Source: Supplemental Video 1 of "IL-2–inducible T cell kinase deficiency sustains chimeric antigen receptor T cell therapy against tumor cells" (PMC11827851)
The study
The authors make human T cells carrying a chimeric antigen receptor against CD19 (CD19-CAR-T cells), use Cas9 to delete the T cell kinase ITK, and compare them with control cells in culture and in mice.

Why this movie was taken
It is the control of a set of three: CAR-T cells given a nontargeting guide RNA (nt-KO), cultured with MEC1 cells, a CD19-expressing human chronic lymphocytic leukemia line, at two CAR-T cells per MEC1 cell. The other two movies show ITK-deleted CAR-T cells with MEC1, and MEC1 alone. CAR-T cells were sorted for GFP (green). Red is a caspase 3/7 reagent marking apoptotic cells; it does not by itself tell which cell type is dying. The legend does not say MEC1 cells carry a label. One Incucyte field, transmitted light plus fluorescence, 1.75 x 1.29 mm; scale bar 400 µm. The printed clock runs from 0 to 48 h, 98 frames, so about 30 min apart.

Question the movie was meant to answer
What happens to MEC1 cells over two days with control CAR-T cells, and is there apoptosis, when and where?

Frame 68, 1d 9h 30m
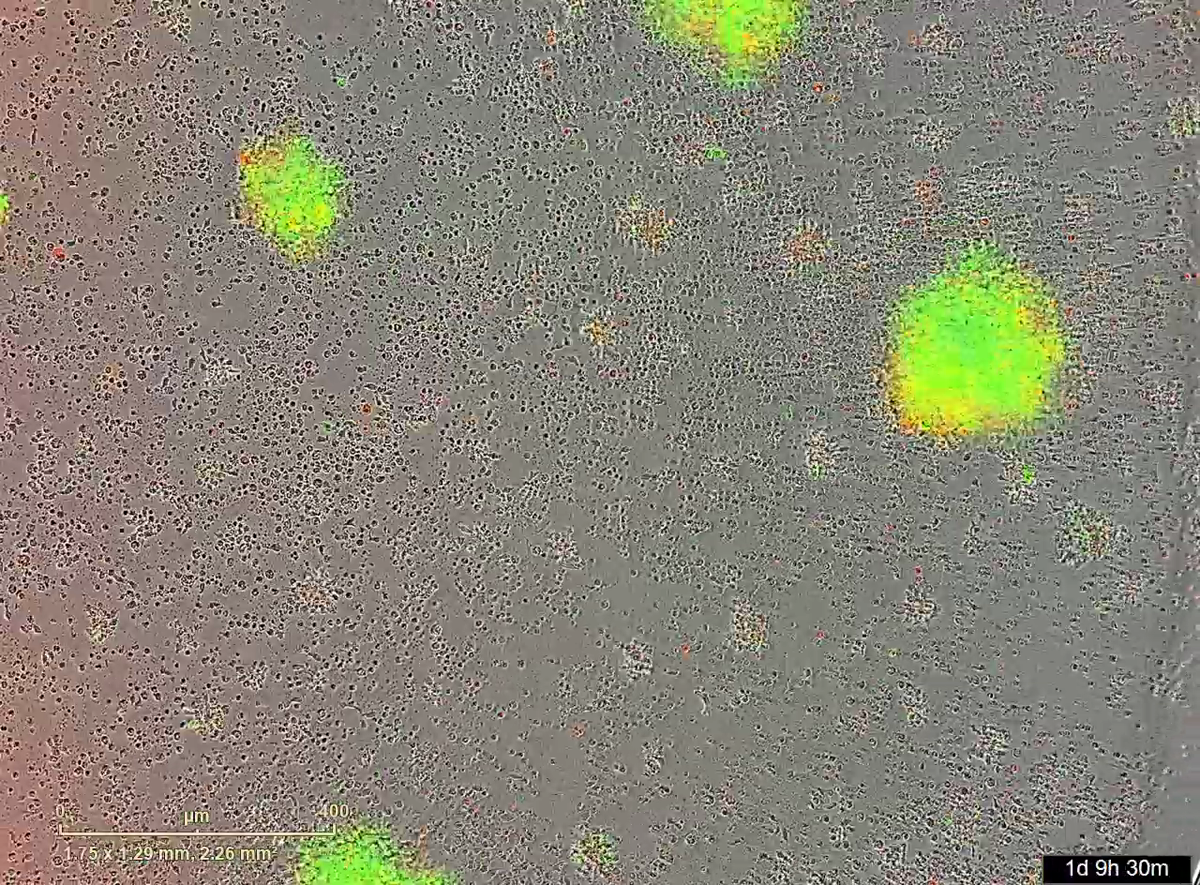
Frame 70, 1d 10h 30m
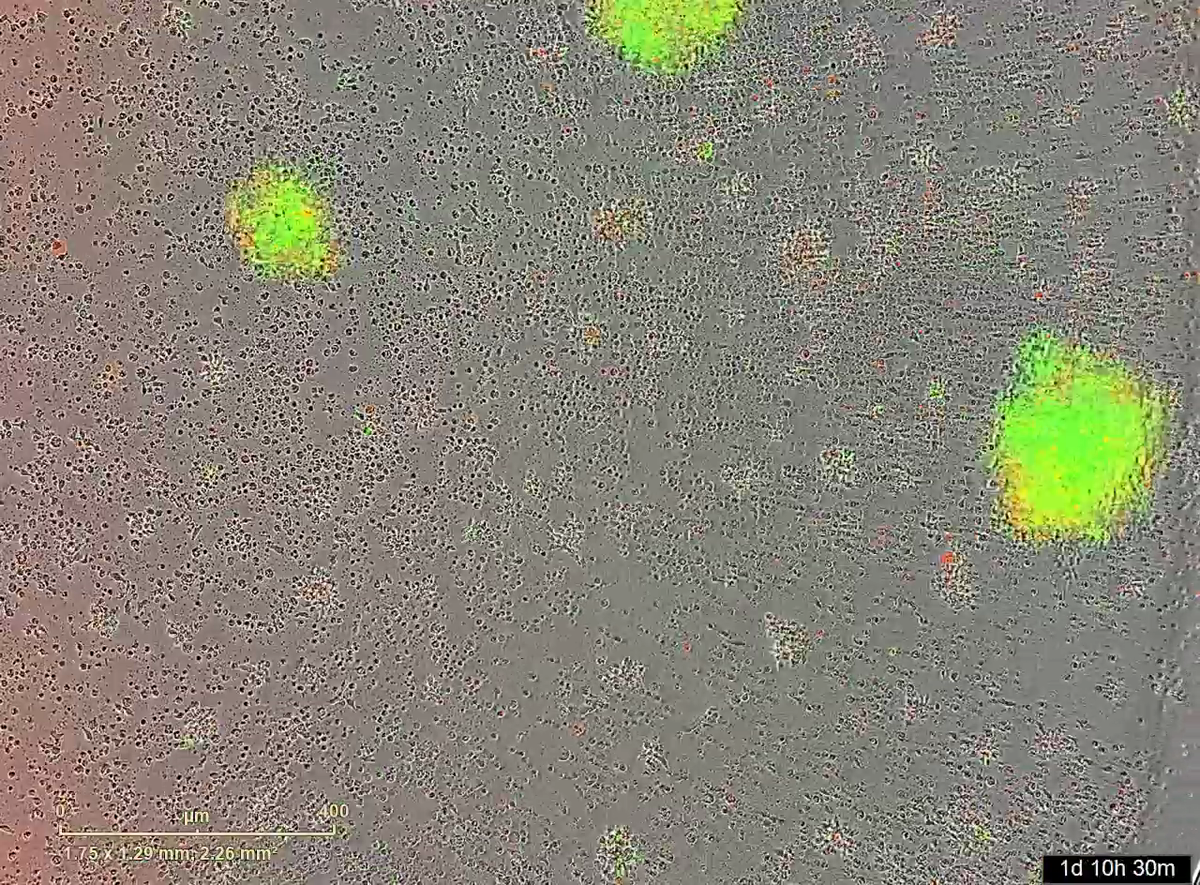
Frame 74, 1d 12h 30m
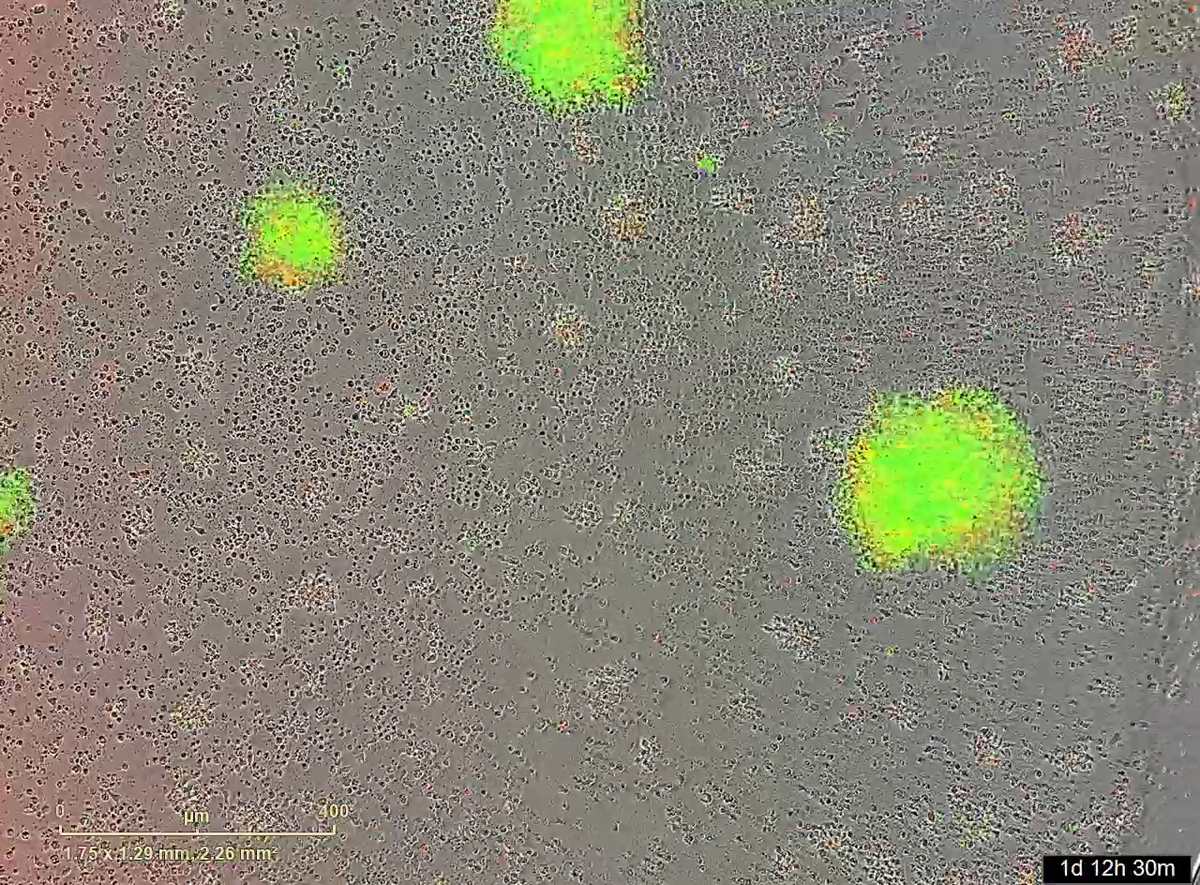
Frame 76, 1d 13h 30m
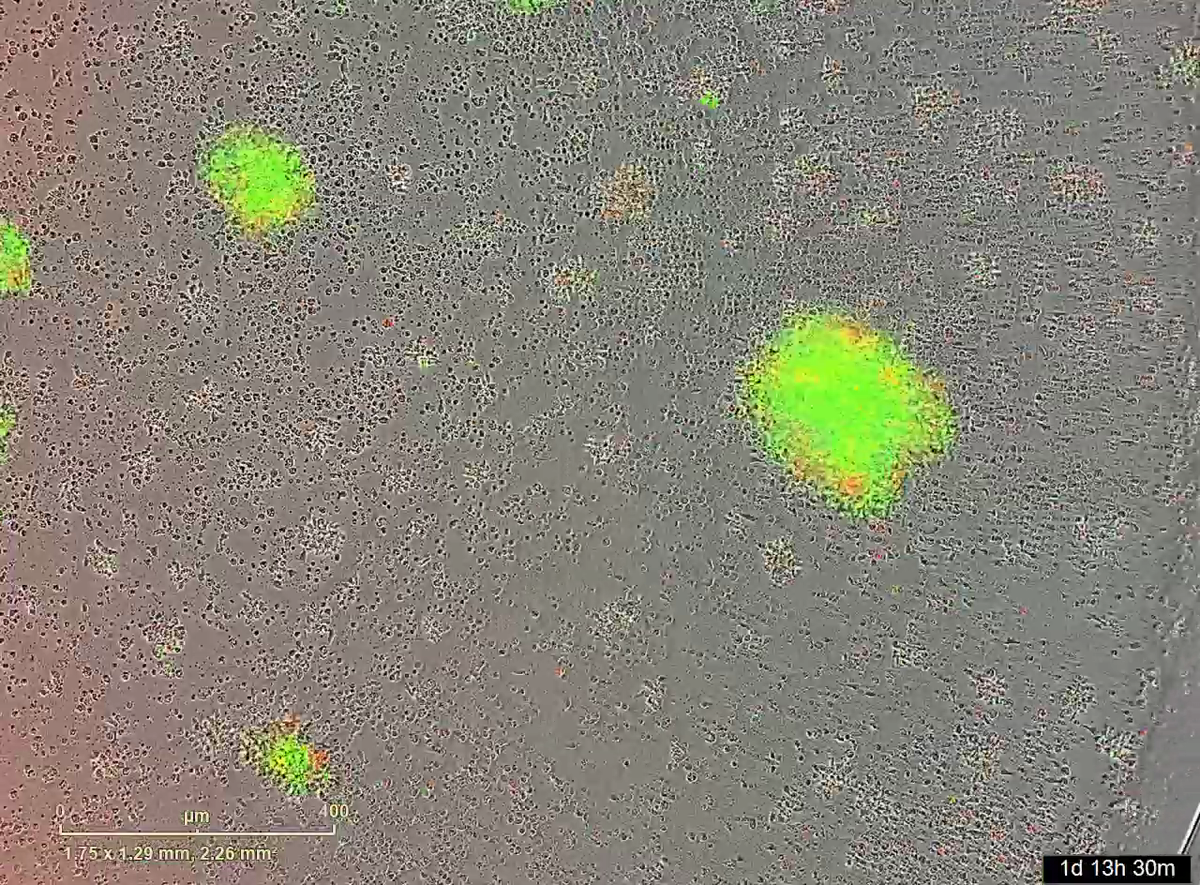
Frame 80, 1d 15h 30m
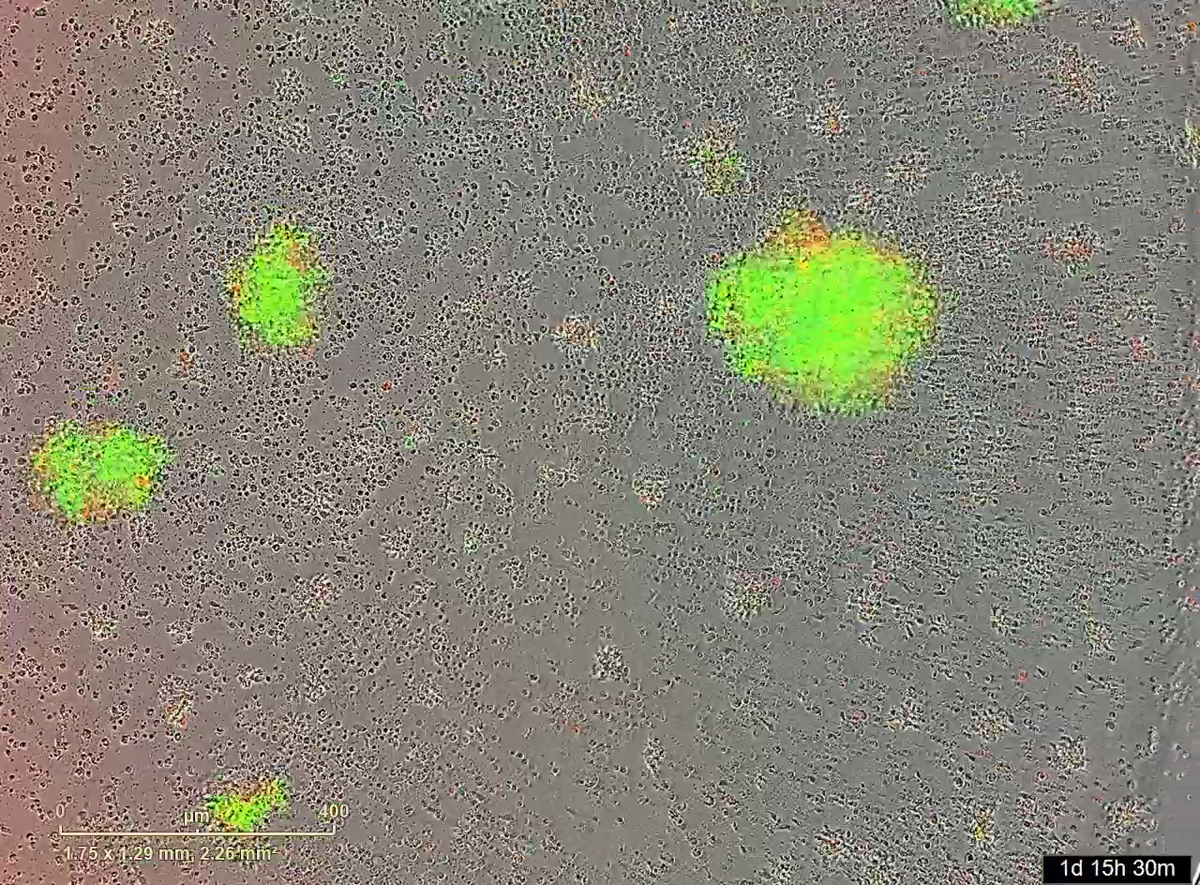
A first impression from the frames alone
Caspase signal in the largest mass falls in the second day while its GFP stays bright. Seen: the mass is strongly caspase-positive at about 24-30 h, then becomes almost purely GFP-bright by 44-48 h; the notes estimate the outer layer keeps about a third of its signal with GFP unchanged. Established: caspase reagents label dying cells, but late dead cells can lose signal through lysis or detachment. Inference: targets may be exhausted, killing may have slowed, dead cells may have been cleared or broken down, or caspase-poor cells may have been added by fusion. A persistent, still adhesive GFP-positive cluster after apoptosis has subsided would be a post-killing state of the CAR-T cells worth characterising.

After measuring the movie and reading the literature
Death signal fades from largest CAR-T mass
In the largest clump of CAR-T cells attacking leukemia cells, the red signal for dying cells peaks at about a day and then fades while the clump stays green and does not shrink, most likely because few targets are left and dead cells lose the dye.

Three things the claim needs could not be tested: which cells are red (MEC1 carry no label), how many targets survive, and whether fresh targets would restore the signal in this well.

What is seen is narrow and solid. CAR-T cells and leukemia cells gather into green clusters that fuse. In the largest mass, followed from f52 to f97, red minus blue falls from 98 to 56 while area stays near 34,000 px. In its outer layer red returns to the 6 h level (135, up to 172, back to 135) while green stays at 176-187. The reader's observation is right, though the outer layer keeps nearer half than a third. The core is partly saturated in green and keeps some red (77 against 56 at 6 h).

It is not general in this movie. Of five clusters that could be linked in the second half, two fall, two rise slightly and one is flat. In the ITK-deleted co-culture six of seven fall. Field-wide mean red peaks at 24.5 h here and about 20 h there, but uncorrected summed red rebounds after f73. With one field each, no ITK effect should be read from this.

The mixed behaviour speaks against simple loss of reagent in the well, as do a steady red background, rising specks in MEC1 alone and clumps that redden late. Local depletion is not excluded. Dilution by growth or fusion contributes, but red falls from 98 to 76 between f67 and f73 at nearly constant area. Red outside the masses rises only a little, so visible shedding is a minor route.

The best explanation, about 70%, is that killing in this mass is largely finished and the dead cells have lost their dye. The paper's own Methods say that red 'would finally disappear as the apoptotic cells underwent cell death', and lysis of MEC1 is near complete at 48 h at this ratio. Cause and mechanism remain inferred. The three clusters that do not fall mean killing may continue elsewhere at 48 h.

The reader's further idea, a post-killing state worth characterising, is not shown by the movie, and its simplest test is already in the paper in bulk: in Figure 4F CAR-T cells rechallenged with MEC1 in 48 h rounds keep killing. Merging CAR-T clusters whose killing slows are described in PMC6891905. What remains is a descriptive time course of one mass: real, mostly expected, of low interest.

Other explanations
1. Reagent depletion or bleaching, about 10% as main cause. For: both co-cultures fall; MEC1-alone has few dying cells and cannot exclude depletion; its left-edge background drifts slightly down late (plot). Against: left-edge red is steady in the main movie (35 at f61 and f97); specks rise in MEC1-alone; GFP-poor clumps redden at f90-97; 3 of 5 clusters in the same well do not fall, which a well-wide loss would not predict.
2. Dilution by fusion, growth or thickening, about 12% as main cause, probable contributor. For: clusters fuse and total green area rises; thickness is not measured. Against: f67 to f73 RB falls 98 to 76 at area 27,744 to 29,408 px.
3. Display, compression or focus, about 5%. For: composite pixels; outer-layer texture drops from 40 (f37) to 31 (f61). Against: texture then flat (31-33, f61-97) while red falls.
4. Red cells shed or sorted into GFP-poor clumps, about 3% as main route. For: outside red rises 0.14M to 0.26M (f61 to f97) and late reddish clumps are seen. Against: far less than the roughly 1.4M lost from this mass. Cells leaving the field or focal plane are not excluded.
5. Red CAR-T cells that recovered: not excluded by colour; unlikely from established knowledge of executioner caspases.

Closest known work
Nearest: PMC11827851 (source, passages and figures opened): says the red label disappears on death and reports repeated 48 h killing rounds (Fig 4F). Left as new: only the descriptive time course in one mass.
PMC6891905 (passages opened): CAR-T cells merge into large clusters that envelop tumor cells; killing slows after 6 h, 75% eliminated by 18 h. Same: merging and slowing. Differs: micropatterned myeloma islands, 18 h, no caspase fall in persistent clusters in the passages read.
PMC8720079 (passages opened): membrane permeabilisation and dextran efflux in secondary necrosis. Differs: L929 cells, no CAR-T cells, no caspase dye.
PMC10101951, PMC8560965, PMC13669678: opened, no passage matched the search terms, so not informative.
PMC8771540: abstract opening only.

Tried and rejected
- First segmentation script returned nothing; redone at lower resolution.
- A 130 px nearest-neighbour track of the largest mass held only for f86-97; re-linking with wider gates gave f52-97.
- My first draft said the fall was general to clusters of this movie; rejected, 2 of 5. My first draft treated Figures 3-8 as irrelevant; wrong for Figure 4F.
- Linking is limited: few clusters stay in view 12 frames or more, and fusion changes area. The ITK-KO early window yielded no track (0 of 0), so its rise is shown only by field means.
- ITK-KO largest-mass RB rises slightly late (53±2 at f74-80 to 59±2 at f86-97), so the fall is not monotonic.
- Uncorrected sums fall little and rebound after f73.
- Last file frame duplicates the one before (0.2); ignored.

